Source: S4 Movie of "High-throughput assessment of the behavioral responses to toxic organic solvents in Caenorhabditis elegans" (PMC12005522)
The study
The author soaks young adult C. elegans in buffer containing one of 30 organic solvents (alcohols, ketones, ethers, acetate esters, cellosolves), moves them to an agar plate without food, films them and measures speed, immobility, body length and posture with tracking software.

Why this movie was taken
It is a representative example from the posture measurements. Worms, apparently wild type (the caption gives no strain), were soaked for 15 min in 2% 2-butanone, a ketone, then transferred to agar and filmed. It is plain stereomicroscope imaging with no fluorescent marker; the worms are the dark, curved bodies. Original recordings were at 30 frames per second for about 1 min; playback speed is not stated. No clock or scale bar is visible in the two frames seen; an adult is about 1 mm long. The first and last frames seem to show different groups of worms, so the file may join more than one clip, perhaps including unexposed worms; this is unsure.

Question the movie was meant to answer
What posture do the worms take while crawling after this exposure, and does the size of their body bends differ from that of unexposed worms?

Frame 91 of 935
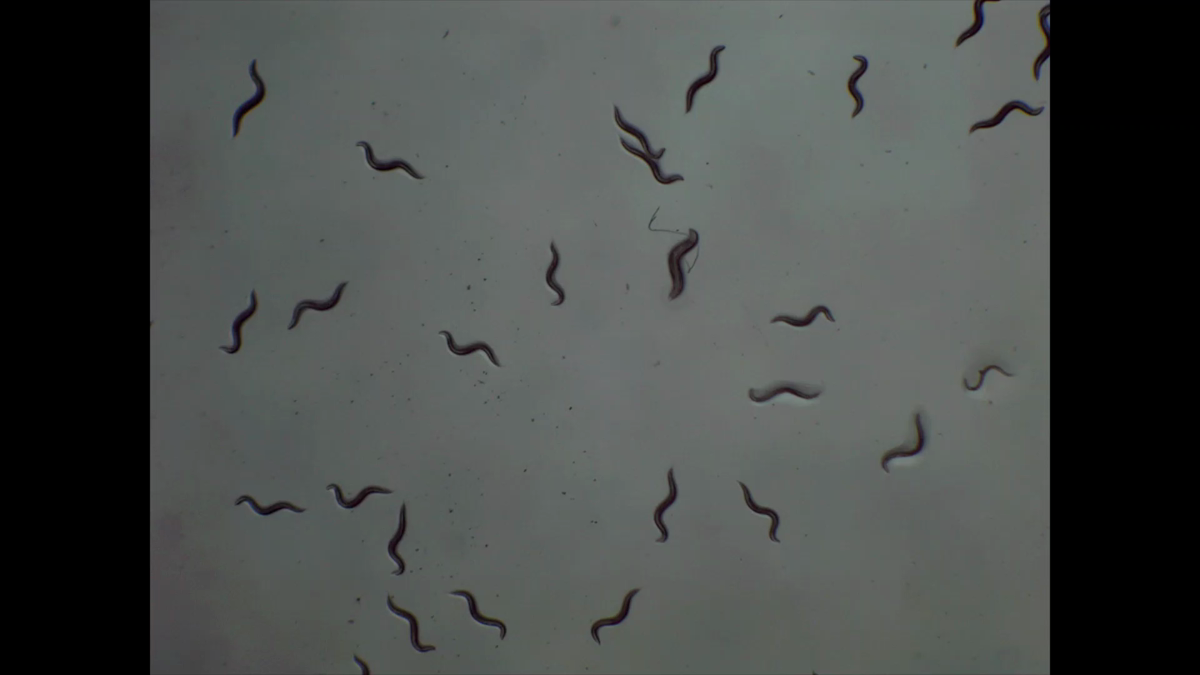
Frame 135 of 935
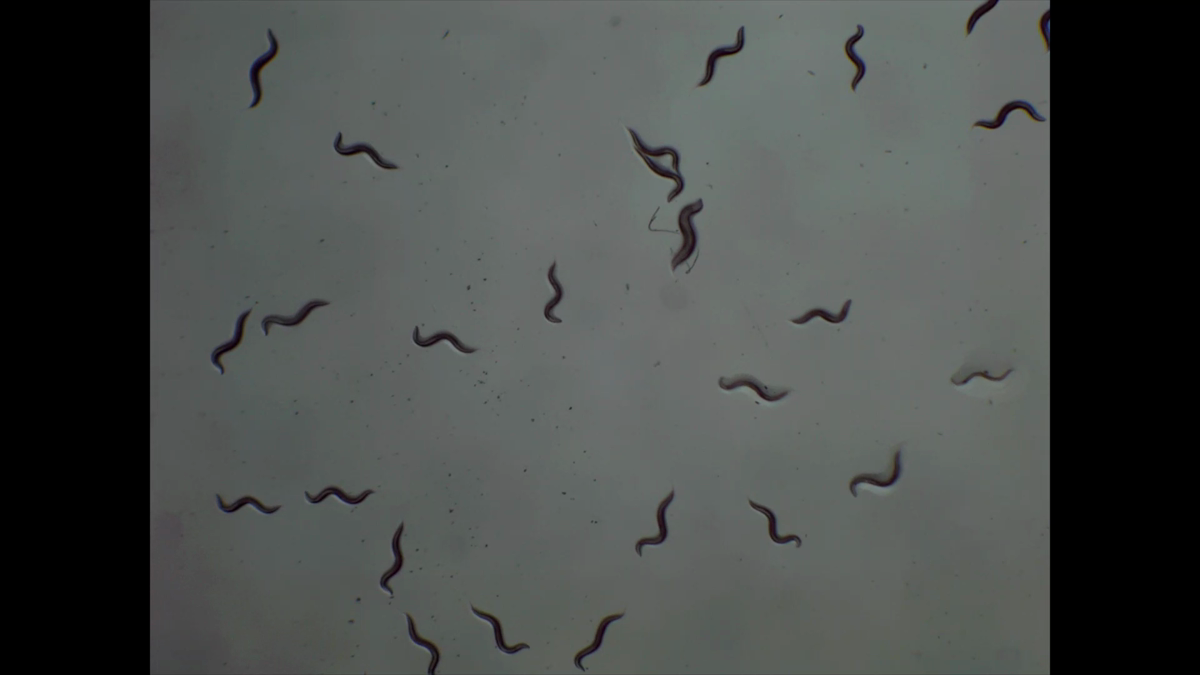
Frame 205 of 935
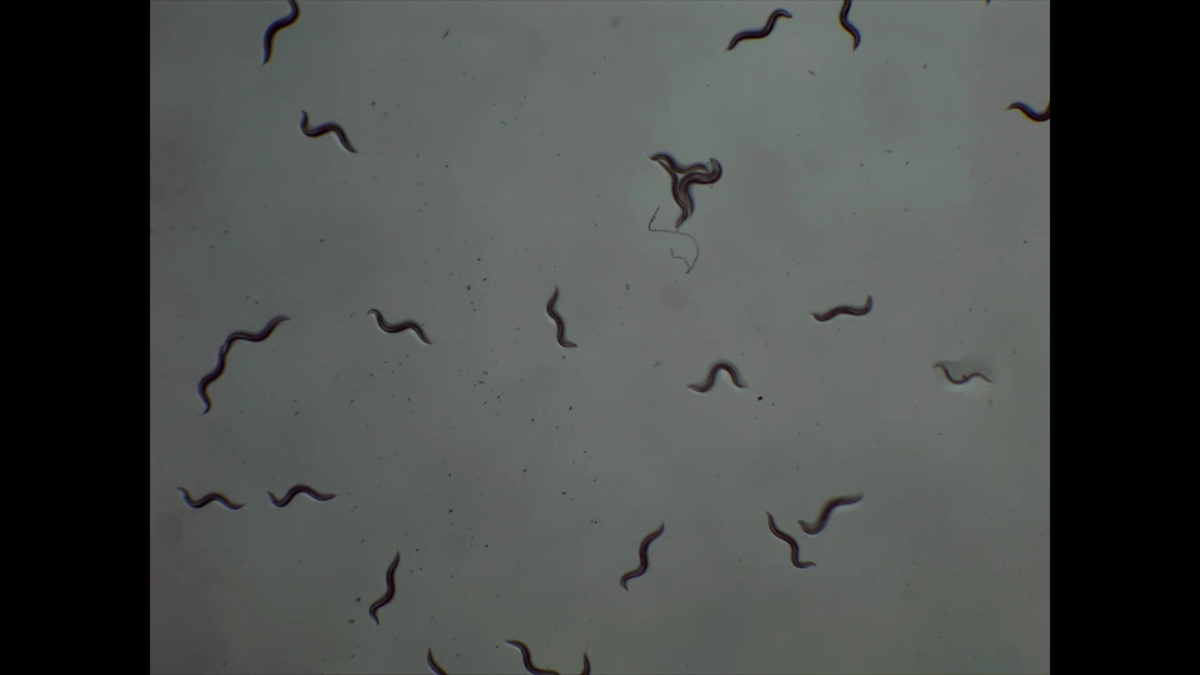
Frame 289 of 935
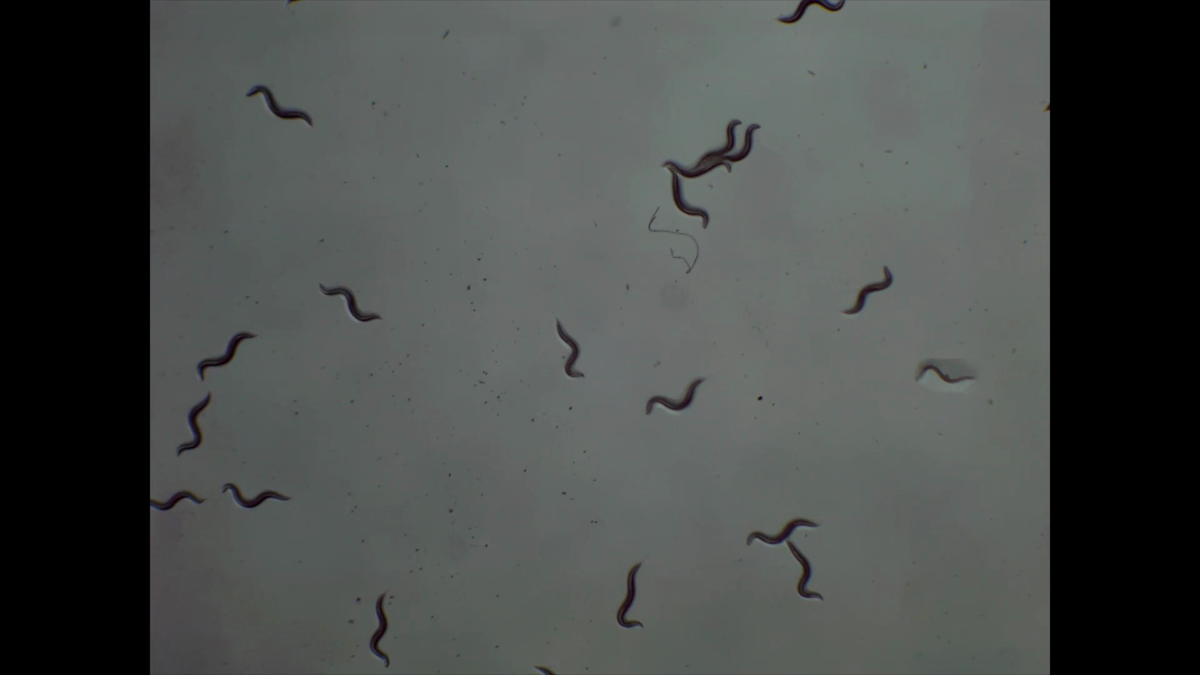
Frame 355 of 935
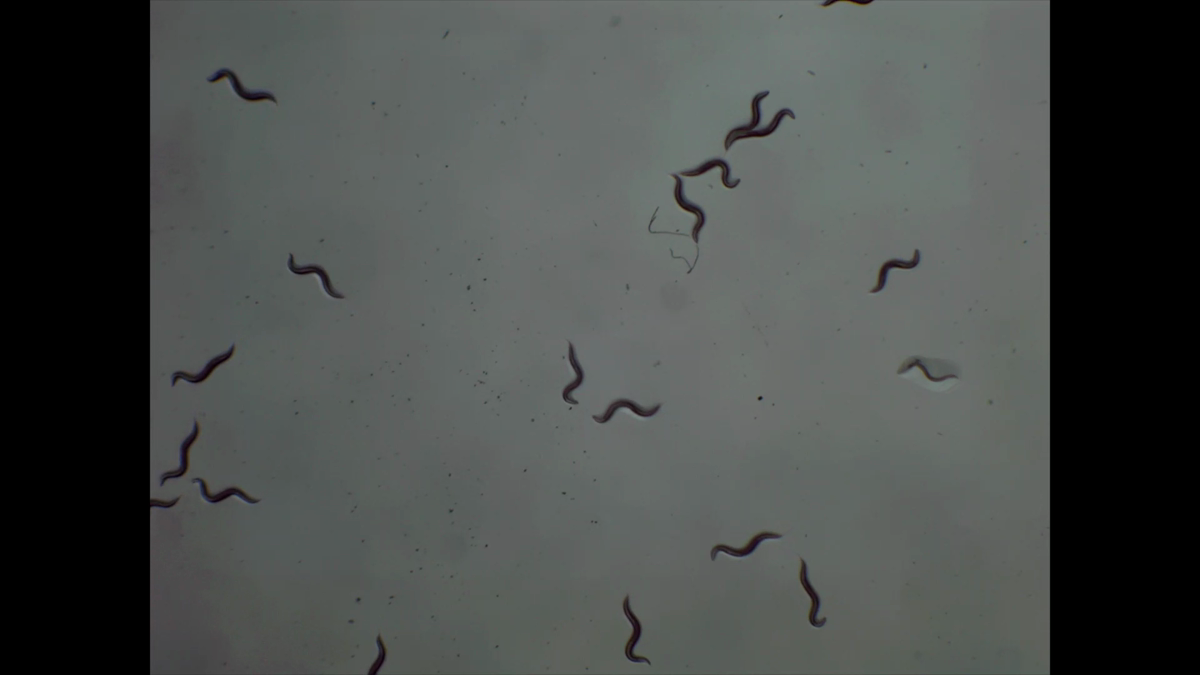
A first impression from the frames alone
The bending wave may run down the body at an unchanged speed while the rhythm slows, so one change could explain the deep bends. The notes measure one midbody bend as about 32% of the body in controls and 55% after exposure, and a cycle as about 62 against 97 frames. Taking one bend as half a wavelength gives about 0.64 and 1.1 body lengths per wave, so the wave travels about 0.010 and 0.011 body lengths per frame, almost the same (about 0.010 in each if the shorter exposed bodies are corrected for). The inference is that the ketone may slow the bend-generating oscillator, probably near the head, and leave the tailward relay delay alone. With peak curvature also unchanged, a longer wave must turn the body through a larger angle, so bigger bends need no stronger muscle contraction or altered stretch feedback. This is a simpler reading than the one in the notes. It depends on both clips playing at the same speed, and general slowing by cold should slow the relay as well.

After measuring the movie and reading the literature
Ketone-treated worms make longer waves, not sharper bends
After a 2-butanone soak, worms bend no more sharply than untreated worms but spread each wave over about twice as much of the body (longer than every worm of the untreated clip in 11 of 12 tracks), and a slower rhythm alone probably does not explain this, because untreated worms that bend slowly do not make longer waves.

A crawling worm sends bends from head to tail. The source paper reports larger bends after 2-butanone, and its summary drawing (Fig 9) shows the same number of bends, only taller. The first reader proposed that only the rhythm slows while the wave keeps its usual speed, so each wave becomes longer.

The numbers hold up. Against the control in the same movie, butanone worms take 98 rather than 64 frames per cycle and have a wavelength of 1.23 rather than 0.63 body lengths. In 11 of 12 tracks the wave is longer than in any control track. Wave speed is equal in pixels (1.00, CI 0.76-1.26) and similar in body lengths (1.16, CI 0.90-1.47), and curvature is not raised. Single-frame shapes agree. In midbody alone the wave is 1.22-1.45 times faster, so "unchanged" is approximate.

The geometric half of the idea is supported for groups: changing only wavelength in the control curvature profile moves bend size from 0.035 to 0.098 body lengths, against 0.043 and 0.104 observed. Across single butanone worms, however, bend size follows curvature rather than wavelength.

The causal half is doubtful, and its direct test, slowing only the oscillator, cannot be run here. If delay were fixed, naturally slow control worms should have long waves; instead, delay grows with cycle. Against its own control's line, delay is short in 20 of 20 butanone tracks, including 9 of 9 inside the control cycle range, in 24 of 25 tetrahydrofuran tracks, and in 0 of 10 isopropanol tracks. I therefore favour two changes: a slower cycle and a shorter delay relative to it. Two results go the other way: within butanone, delay is unrelated to cycle, and wavelength rises with cycle in better-sampled tracks (rho 0.58, n=15), although that link is partly arithmetic. Tetrahydrofuran worms show the reverse. I leave the one-change idea at about 25%.

What makes the wave longer is untested. Contraction alone fits poorly: 1% butanone shrinks worms nearly as much as 2% without significantly larger bends, and wavelength does not follow length. The amplitude increase is lost in tax-4, whose crawling is nonetheless slowed by butanone (longer exposure), but wavelength there is unknown.

Longer waves are known from swimming, with a faster rhythm; load lowers wavelength and frequency together. A longer wave with a slower rhythm on agar runs against that trend. I found no earlier report, but the search was partial, and each condition is one plate of about 10-20 usable tracks.

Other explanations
A. One change: slowed oscillator, fixed relay delay (about 25%). For: wave speed near control in butanone and THF (BL); in butanone delay is unrelated to cycle, and wavelength rises with cycle in better-sampled tracks. Against: controls do not keep a fixed delay; midbody delay falls 47 to 32 frames; in THF delay DOES follow cycle (rho 0.54, p=0.005; 0.58, p=0.003 with at least 3 events) and wavelength does not (0.10, p=0.64); by phase fit the butanone wavelength-cycle link is not significant (rho 0.36, p=0.26). Indirect, from speed rather than frequency: 1% ethyl acetate enlarges bends at about 140% of control speed; tax-4 is slowed to about half by 2% butanone (1 h) yet shows no bend increase (15 min).

B. Contracted, stiffer body, as a contributor (about 25%, overlaps with the main account). For: length falls 12% in butanone and THF, not isopropanol. Against: wavelength does not follow length across worms (rho 0.24, 0.11); 1% butanone shrinks worms nearly as much as 2% without significantly larger bends; dioxane and diethyl ether shrink worms (1 h) without larger bends.

C. Sensory or neuromodulatory signalling (overlaps too; untested). For: amplitude increase is lost in tax-4. Mixed: in osm-9 2% butanone gives no significant increase but 3% does. Wavelength was not reported in either.

D. Playback or plate difference (under 5% as full explanation): wavelength is playback-independent and repeats in S5, though plates are one each.

E. Leftover liquid, swimming-like gait (under 10%): swimming has longer waves but a faster rhythm.

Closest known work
NEAREST OPENED: PMC4277086 (passages; Butler et al. 2015). Wavelength varies threefold between crawling and swimming; rising load gradually lowers BOTH wavelength and frequency. Same: wavelength is adjustable. Left as new: wavelength rising while the rhythm slows, on agar, after a solvent, without sharper curvature.

PMC12005522 (source; passages): larger bends after ketones, no wave analysis found.

PMC7986531 (passages): after harsh touch wild type crawls with higher frequency and amplitude but unchanged wavelength, in line with my controls.

PMC5780042 (passages): several rhythm generators along the body with coupling both ways, against a simple head oscillator plus relay.

PMC8560089 (passages): with viscosity, frequency falls and curvature rises; here curvature does not rise.

PMC12520774 (keyword passages): flp-15 mutants have larger body bends; no wavelength measurement returned.

PMC3391229: abstract only. Xu et al. 2018 (descending gap-junction pathway and wave propagation) seen only as a citation.

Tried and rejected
- Single best cross-correlation lag: sometimes picked a negative lag one cycle away; replaced by event following.
- Angular amplitude from the profile script: 103-139 degrees in some groups reflected unwrap jumps; replaced by per-frame tangent range and not used.
- Body length as predictor of wavelength: no significant correlation.
- Fixed delay versus fixed wavelength by scatter: does not separate them in butanone (log SD 0.36 vs 0.38) or THF (0.20 vs 0.19).
- Wavelength as predictor of bend size across butanone worms: failed (rho 0.10).
- Extrapolating controls to a 98-frame cycle is beyond most control data; the matched-range count in a check replaces it.
- S1 and S2: tracker overlay; not analysed (a check shows S1; S2 opened).

